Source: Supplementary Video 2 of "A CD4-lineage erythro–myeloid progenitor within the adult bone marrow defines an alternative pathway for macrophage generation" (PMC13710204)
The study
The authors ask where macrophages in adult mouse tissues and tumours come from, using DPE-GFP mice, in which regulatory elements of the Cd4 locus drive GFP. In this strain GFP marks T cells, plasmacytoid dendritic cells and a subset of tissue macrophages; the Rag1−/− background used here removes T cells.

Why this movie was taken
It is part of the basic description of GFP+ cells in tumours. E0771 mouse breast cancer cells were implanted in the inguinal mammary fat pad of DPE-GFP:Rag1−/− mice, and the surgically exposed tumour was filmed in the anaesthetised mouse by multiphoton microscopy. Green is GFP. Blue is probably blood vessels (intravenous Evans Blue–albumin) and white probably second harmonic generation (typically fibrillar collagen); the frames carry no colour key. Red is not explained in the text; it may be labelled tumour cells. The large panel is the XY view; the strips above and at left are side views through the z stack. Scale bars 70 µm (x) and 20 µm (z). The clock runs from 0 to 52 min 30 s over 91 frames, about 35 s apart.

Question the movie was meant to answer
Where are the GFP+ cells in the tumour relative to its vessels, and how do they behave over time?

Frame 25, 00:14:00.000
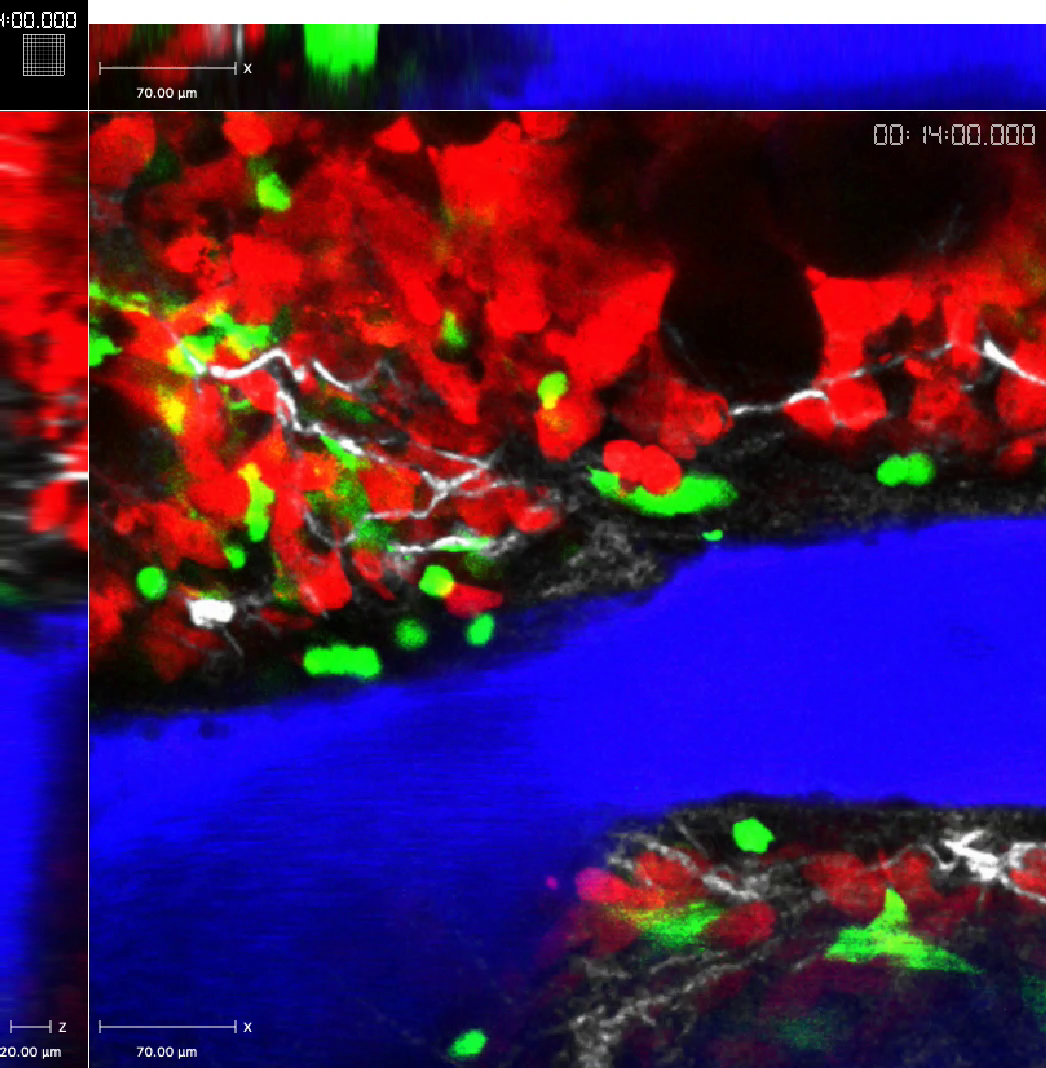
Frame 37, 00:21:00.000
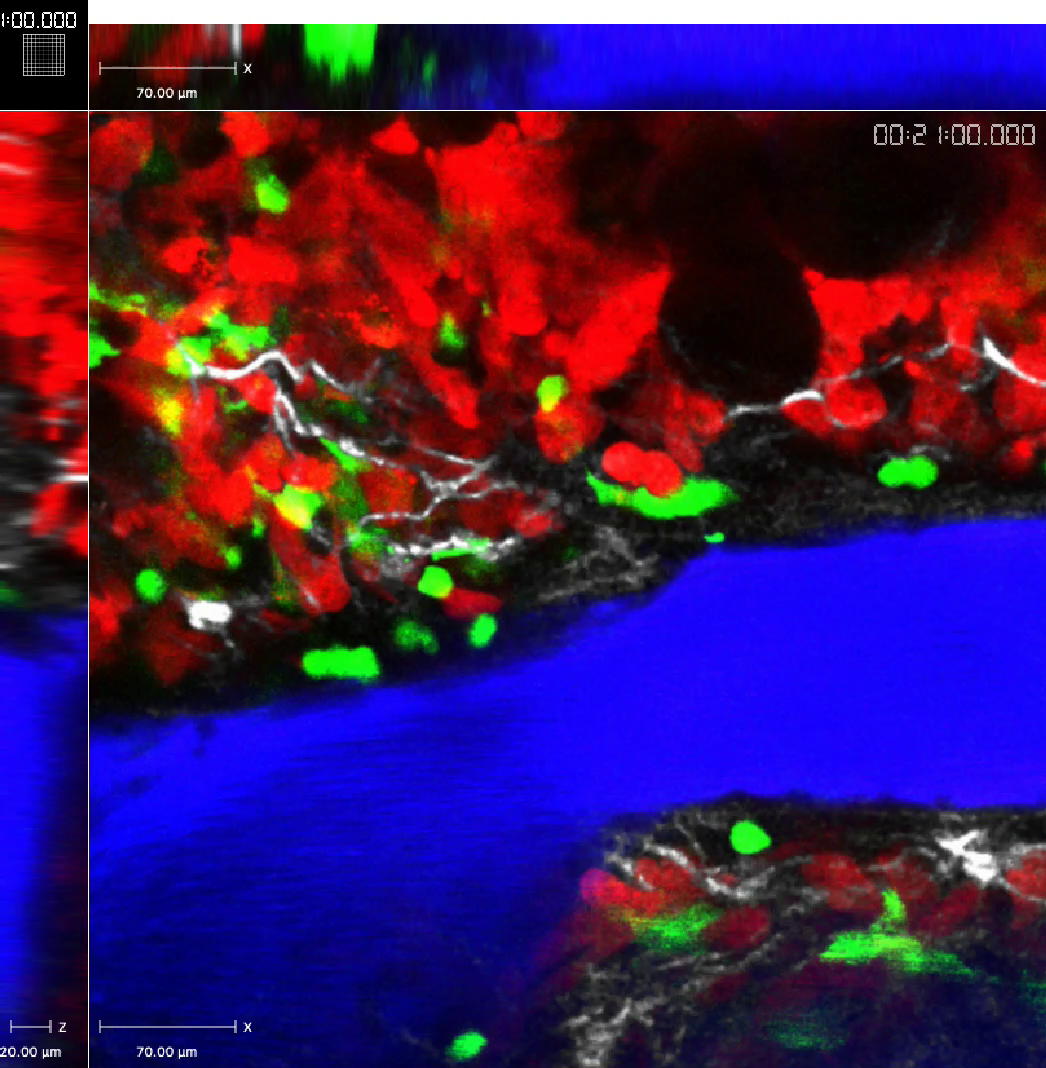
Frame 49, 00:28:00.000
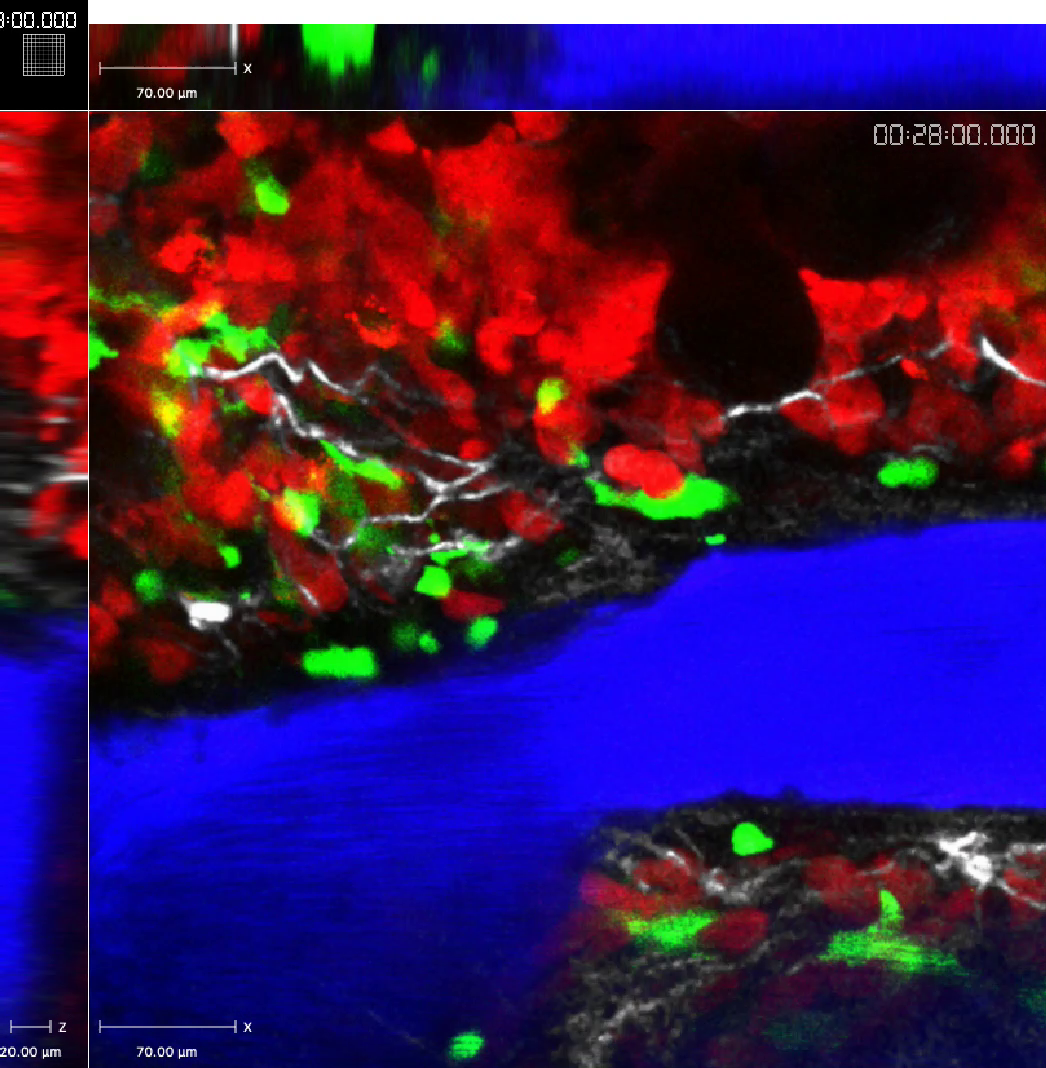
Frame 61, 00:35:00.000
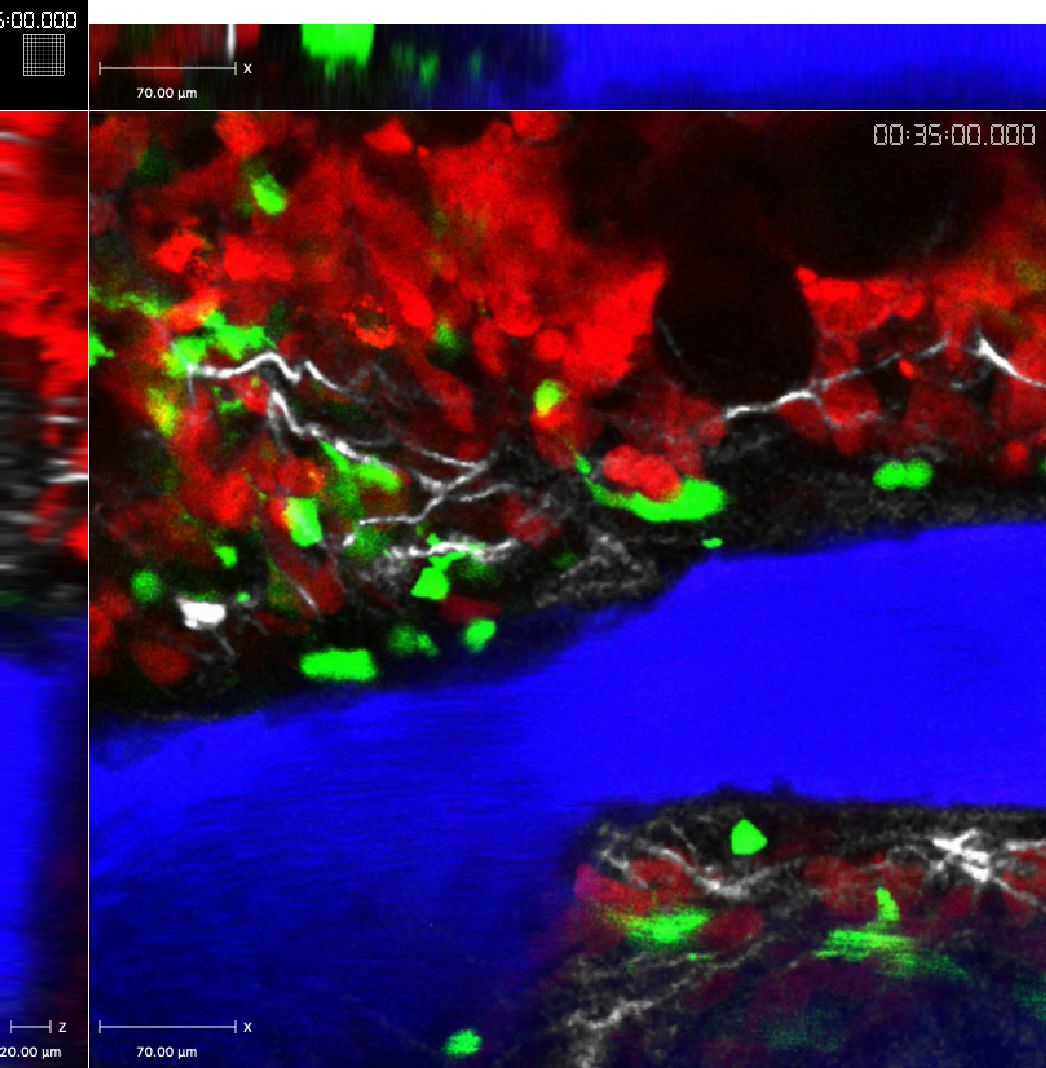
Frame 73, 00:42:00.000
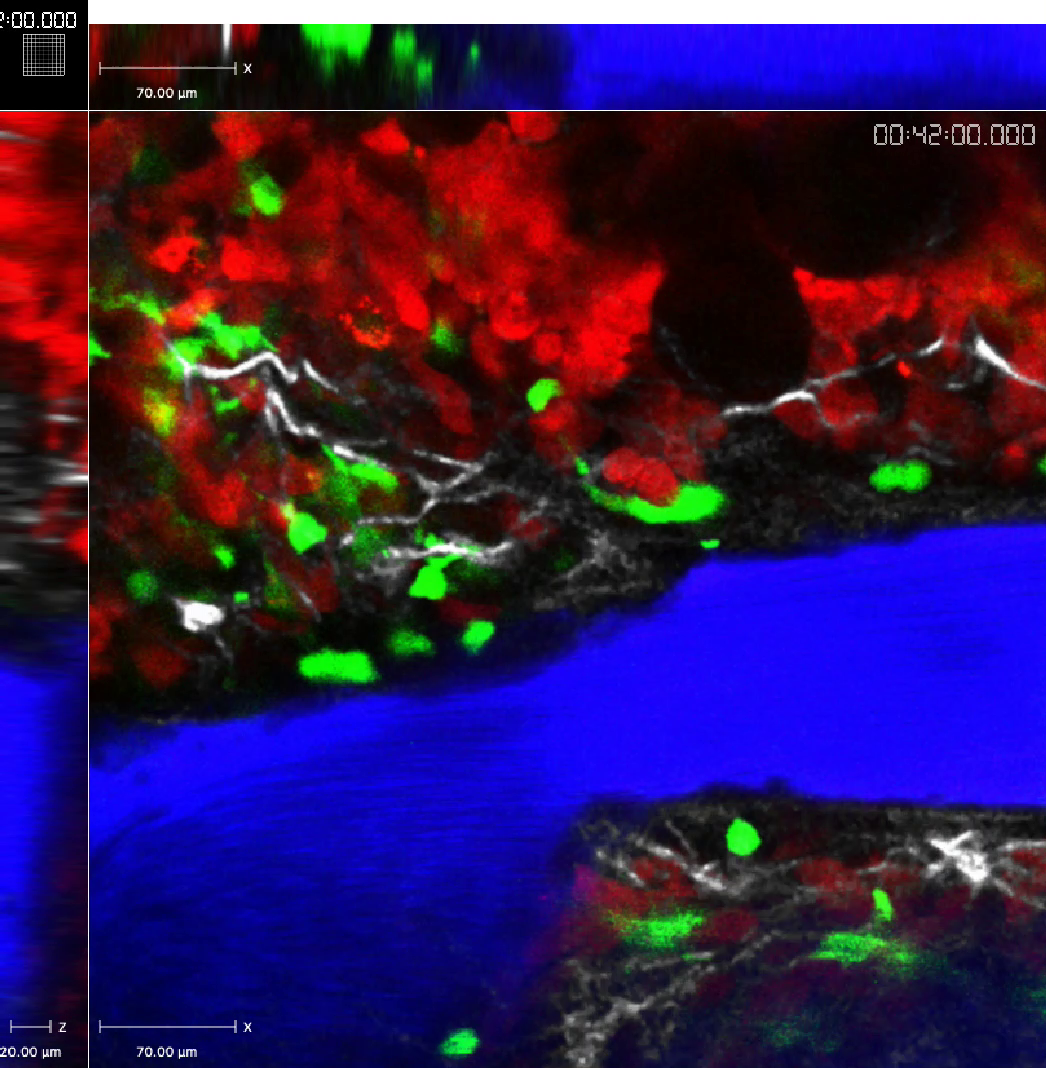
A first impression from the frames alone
GFP-negative cell-like bodies gather on the vessel wall during the session. Round tracer-excluding shapes about 10 µm across lie near the sleeve-side wall, becoming most distinct late. A bumpy tracer-excluding mound also appears on the opposite wall by about 24 min and stays. Freely flowing cells would not persist between frames. Inference: neutrophils, monocytes or platelet-leukocyte clumps are adhering, perhaps because surgery or light activates endothelium. None has GFP, so if monocytes are among them, any DPE-GFP+ macrophages they make would have to switch the reporter on after exit.

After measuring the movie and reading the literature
Unlabelled cells cling to a tumour vessel wall
In one tumour vessel, dark GFP-negative cell-sized shapes stay at the wall and one of three wall bumps creeps about 30 micrometres, but these were there from the first frame, so a gathering of cells during filming is not shown, and white blood cells sticking to tumour venules is already known.

The claim that cells gather on the vessel wall during filming fails its own count. Free dark bodies near the sleeve-side wall average 2.6 per frame at the start and 2.7 at the end. Tests of what the bodies are (leukocyte labels) and of what surgery or light does (a baseline) cannot be run on this movie.

What remains is smaller. The vessel is filled with a fluorescent plasma protein, and unlabelled cells appear as holes in it. After stretching the nearly saturated blue channel, holes about 8 um across lie at the wall from frame 1. Most detections are brief: 44 of 62 tracks are single sightings. Ten tracks have four or more detections, at about five positions, and the longest run for 15-23 detections. The flowing lumen, by contrast, loses its pattern within one frame. None of the long tracks carries green above about 10, while a GFP+ cell outside the wall reads 250.

On the opposite wall three bumps are present in frame 1. One of the three moves: it travels about 31 um relative to its near-stationary neighbour, slowing from 1.8 um/min to zero. Thirty micrometres of that occur in frames 1-31, when the tissue drifts 1.1 um; when drift is greatest the bump is still. A body moving along the wall is the simplest reading. This bump is the mound that was thought to be new at 24 minutes. Its later gain in height coincides with drift and may not be real.

On the sleeve side one translucent mass grows 1.4-2.1 fold, whichever threshold is used. It could be a clump of cells, but the lumen in the slice narrows by about a fifth at one position, dark wall also advances in the neighbouring strip, and one of two side views suggests axial shift.

Adherent leukocytes, mostly attached before filming, explain most of this. That identity is inferred from size, persistence and one movement, in one vessel. One lodged body in the tumour-free fat pad means that neither tumour nor session length needs to be the cause. The reporter switch-on idea is untested: no exit is seen, and the paper argues for a CCR2-independent source.

The paper's text and supplements do not mention these cells; Fig. 1f could not be opened. Stationary neutrophils in exposed tumour venules (PMC6071013) and negative-contrast leukocytes (PMC8341626) are already published. Only the lack of GFP in this vessel's adherent bodies is left, and it is of low interest.

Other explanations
(a) Endothelial bulges, wall folds or tumour-cell protrusions entering the slice by drift or lumen narrowing: about 20% as the main cause for all; likely for the x=731 bump and part of the mound. For: lumen narrows, XZ strip shifts, dark wall grows in the neighbour strip too. Against: free bodies surrounded by tracer; the mover covers 30 um in frames 1-31 with 1.1 um lateral drift and stops when drift is greatest. (b) Growing platelet-leukocyte clump at the sleeve-side mound: about 35%, for the mound only (1 of 1). For: 1.4-2.1 fold at every threshold, mostly between frames 35 and 60. Against: not separable from an oblique wall. (c) Red cells or sluggish flow: about 7%; the many singletons could be slow passing cells, the long tracks could not. (d) Compression or display artefact: under 5%; late distinctness partly reflects falling tracer brightness.

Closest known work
Nearest: PMC6071013 (opened), surgically exposed mouse tumours, robust neutrophil adhesion in collecting and post-capillary tumour venules, few crawling, the rest stationary. Same: wall-adherent cells in exposed tumour vessels. Differs: antibody-identified cells, CT-26 and rhabdomyosarcoma, 10 min analyses. PMC8341626 (opened): negative contrast with Evans blue or dextran, leukocyte rolling and transmigration in unlabelled cells; bone marrow and lymph node. PMC5742122 (opened): patrolling monocyte speeds. PMC5783934 (opened): CD16+ human monocytes crawl on activated endothelium. Left as new: only that the adherent bodies in this one E0771 DPE-GFP vessel lack GFP.

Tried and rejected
Rejected: mound appearing at about 24 min (present at frame 1); net accumulation; lateral drift as cause of the bump's movement. Inconclusive: axial drift (XZ about 4 um, YZ zero); mound growth versus oblique wall; flow direction (scan direction unknown). Failed: checks (errors), a check (no output), rerun as; first GFP control box missed the cell, redone in a check. Searches for surgery- or light-induced adhesion gave no direct tumour test in the openings listed; an E0771 search gave none on adherent cells.

